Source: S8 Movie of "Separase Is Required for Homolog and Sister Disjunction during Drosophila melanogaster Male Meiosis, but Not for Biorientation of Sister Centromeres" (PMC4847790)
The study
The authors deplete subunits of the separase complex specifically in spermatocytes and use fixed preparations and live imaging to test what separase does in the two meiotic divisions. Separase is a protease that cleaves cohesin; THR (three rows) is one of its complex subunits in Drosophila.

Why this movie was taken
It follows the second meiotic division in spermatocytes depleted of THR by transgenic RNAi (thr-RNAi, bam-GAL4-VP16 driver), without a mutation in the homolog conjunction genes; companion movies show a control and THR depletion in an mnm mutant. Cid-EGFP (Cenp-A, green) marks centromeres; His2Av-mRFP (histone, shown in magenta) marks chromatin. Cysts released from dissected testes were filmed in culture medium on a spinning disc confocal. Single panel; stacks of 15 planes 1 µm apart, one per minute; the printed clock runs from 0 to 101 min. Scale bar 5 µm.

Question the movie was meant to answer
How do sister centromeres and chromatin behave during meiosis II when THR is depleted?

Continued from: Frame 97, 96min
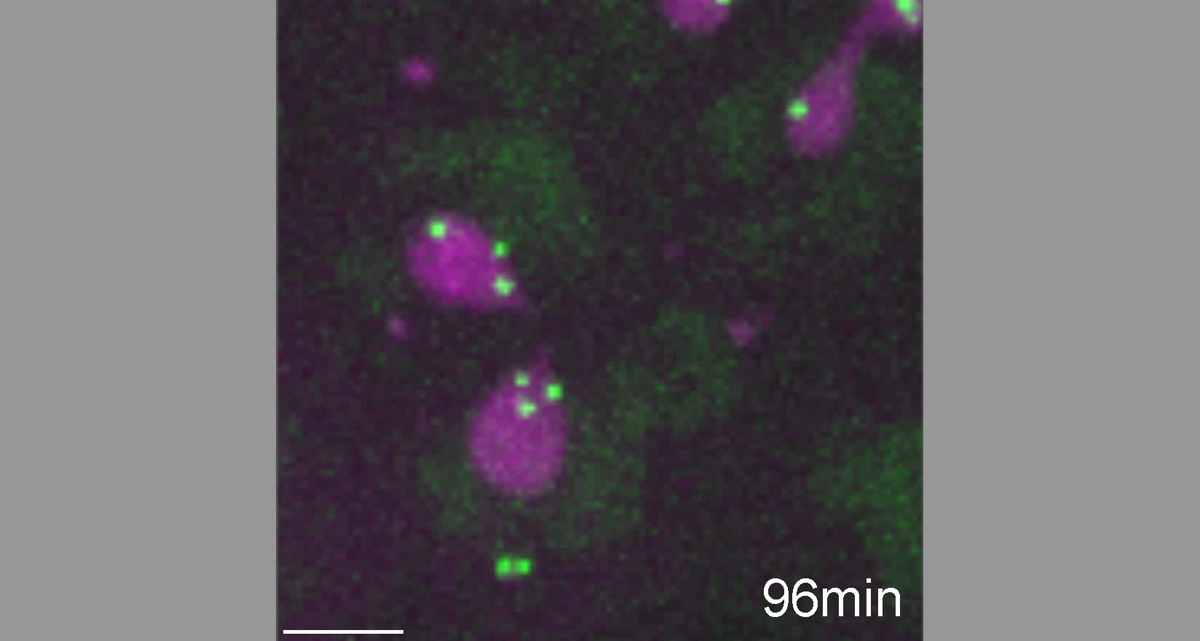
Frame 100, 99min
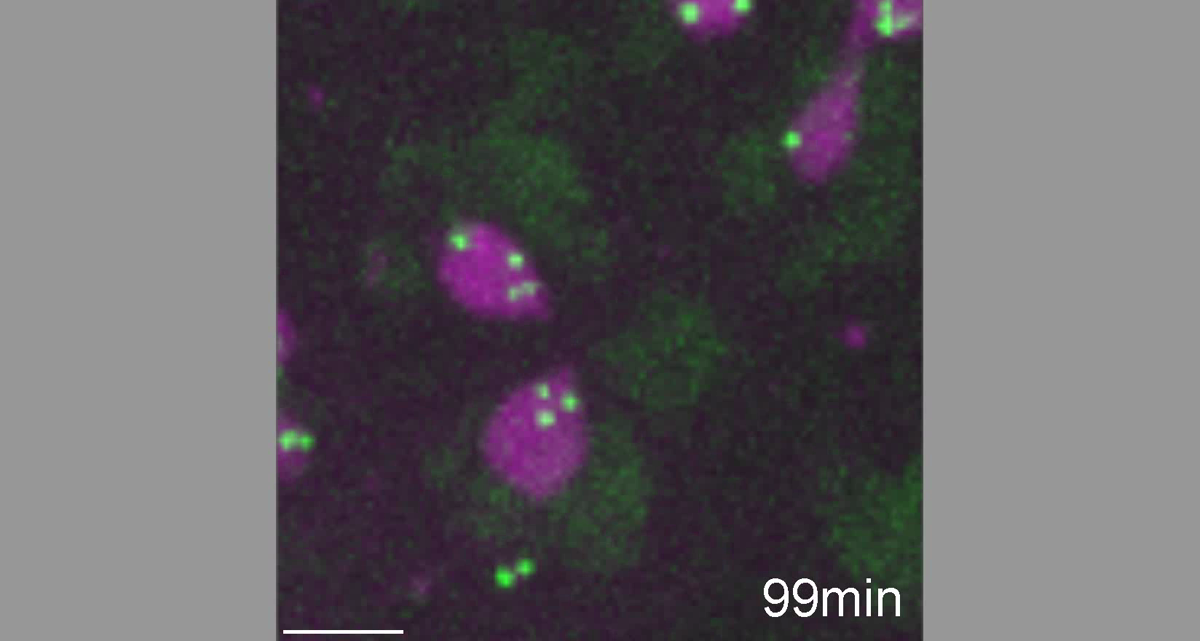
The daughter nuclei remain in their post-meiotic state, but one centromere spot is loosening again into two. In the upper nucleus, the Cid spot nearest the old bridge lengthens from 97 min and resolves by 99 min into two dimmer spots about 0.7 µm apart. The drop in brightness fits the signal of one spot being shared between two centromeres, although movement during the stack could smear it. This spot also opened at 84 and 94 min, then closed, so these are probably sisters, or a conjoined pair, held loosely inside the same nucleus and not sent to opposite ones. The other spots stay compact, three sites per nucleus overall.

His2Av stays smooth, and the nuclei ease toward each other, their centres going from about 7.9 to 7.1 µm apart after 97 min. Their points still face across a gap of about 2 µm, with no strand visible. Relaxation of the stretched cell could do this, though rotation could contribute. The distant pair turns but keeps about 0.9 µm spacing, still outside both nuclei. The neighbouring cell's chromatin bridge dims but persists.

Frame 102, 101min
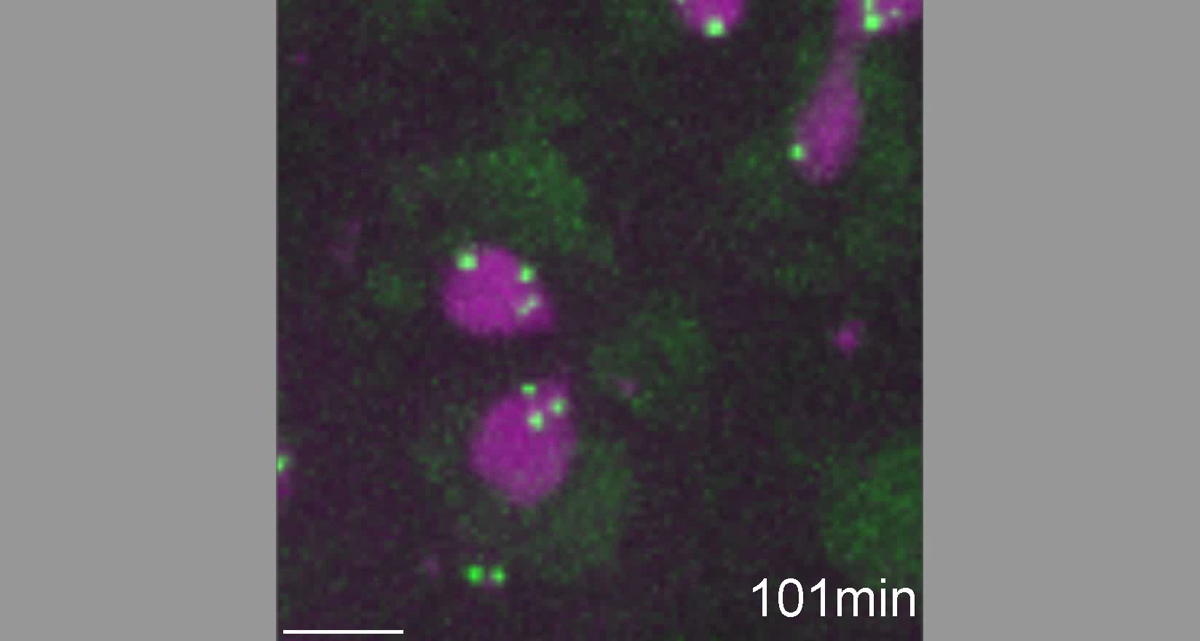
The daughter nuclei end the movie still in their post-meiotic state, with centromeres that loosen but do not part. In the upper nucleus, the Cid doublet nearest the old bridge closes into one elongated spot at 100 min, then reopens to only about 0.5 µm at 101 min. This reversal confirms that the opening at 99 min was not lasting separation. The nuclei round up and their centres ease from about 7 to 6.3 µm apart, consistent with relaxation, though rotation could contribute. Their chromatin points still face each other with no visible strand between. The distant pair remains about 0.9 µm apart, outside both nuclei.

Overall, the cell condensed its chromatin, stretched it and partitioned it into two masses, each with three Cid sites. The doublets that could be followed, one at the waist and one in the upper lobe, went whole into the same nucleus, unlike sisters in a normal anaphase II. Spots were not trackable through the crowded stage near exit, so the 3:3 outcome could still have parted homologs, or sisters of other chromosomes. This fits THR-dependent separase being needed to resolve sister linkage, but persistent homolog conjunction carried over from meiosis I is a second likely link, and this movie cannot weigh the two.

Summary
In normal meiosis II, the spindle bi-orients sister kinetochores and separase removes the last cohesion, so sisters part. Here THR is depleted. At 0–21 min, two unequal interkinesis nuclei pull apart but stay tethered, suggesting incomplete separation in meiosis I. Envelope breakdown and condensation at 21–25 min gather most chromatin into one mass, and a centromere crosses to it from the smaller nucleus, leaving two centromeres outside. From 29 to 49 min, chromosomes congress, some of the eight centromere spots are stretched in opposite directions and recoil, and the distant pair parts to about 6 µm before returning. No orderly anaphase follows. Spots open into smaller ones and His2Av becomes smooth at about 58–63 min, nearly 40 min after envelope breakdown, against about 23 min from breakdown to anaphase in the companion control. The linked mass is drawn into two lobes at 68–80 min, with centromeres at the waist. Two nuclei re-form by 93 min. They end with three Cid sites each, still pointed at one another, and the distant pair outside. Spindle, furrow and cohesin were not labelled, so the forces and linkages are inferred.

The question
Partly answered. Chromatin does not part cleanly: the mass stays linked, centromeres trail at the waist (71–76 min), and a bridge is clear to 82 min and faint at 88–89 min. In the companion control, centromeres lead and sisters part within a few minutes. Eight spots equal the sister pairs of one whole spermatocyte, so each spot before about 50 min is probably an unsplit sister pair. The opposed, stretched pairs (31–49 min) are then more likely conjoined homologs than sister kinetochores, and this movie does not itself show sister bi-orientation; the mnm companion, without conjunction, is the cleaner test. Sisters probably loosen near exit (51–63 min) but stay together where they can be followed: a doublet stretched across the waist at 73–74 min comes together into one nucleus. Spots were not trackable between 56 and 72 min, so the 3:3 outcome could still have parted homologs, or sisters of other chromosomes.

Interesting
1. Two centromeres, with little or no detectable His2Av, stay outside both nuclei yet remain a pair after their excursion (36–56 min). They may be fourth chromosomes, or centromeres on overstretched chromatin. The exclusion is clear, but identity is a guess. Chromosome-specific FISH and a nuclear-envelope marker would test this.

2. Chromatin decondenses before it is divided, and its centromeres trail (61–80 min). Meiotic exit probably proceeds without disjunction, and spindle elongation or cytokinesis then forces partition. I am fairly sure of the order, but not of the force. Tubulin and myosin reporters, with cytokinesis blocked, would separate these causes.

3. One centromere spot behaves as an elastic doublet: its halves straddle the waist at 73–74 min, recoil together into one nucleus, and reopen at 84, 94 and 99 min. Each half carries about half the signal, so I am fairly confident that these are paired centromeres, probably sisters with loose cohesion; clustering of different chromosomes remains possible. Chromosome-specific centromere probes, a cohesion marker such as SOLO, and the mnm mutant would help distinguish sisters from conjoined homologs.

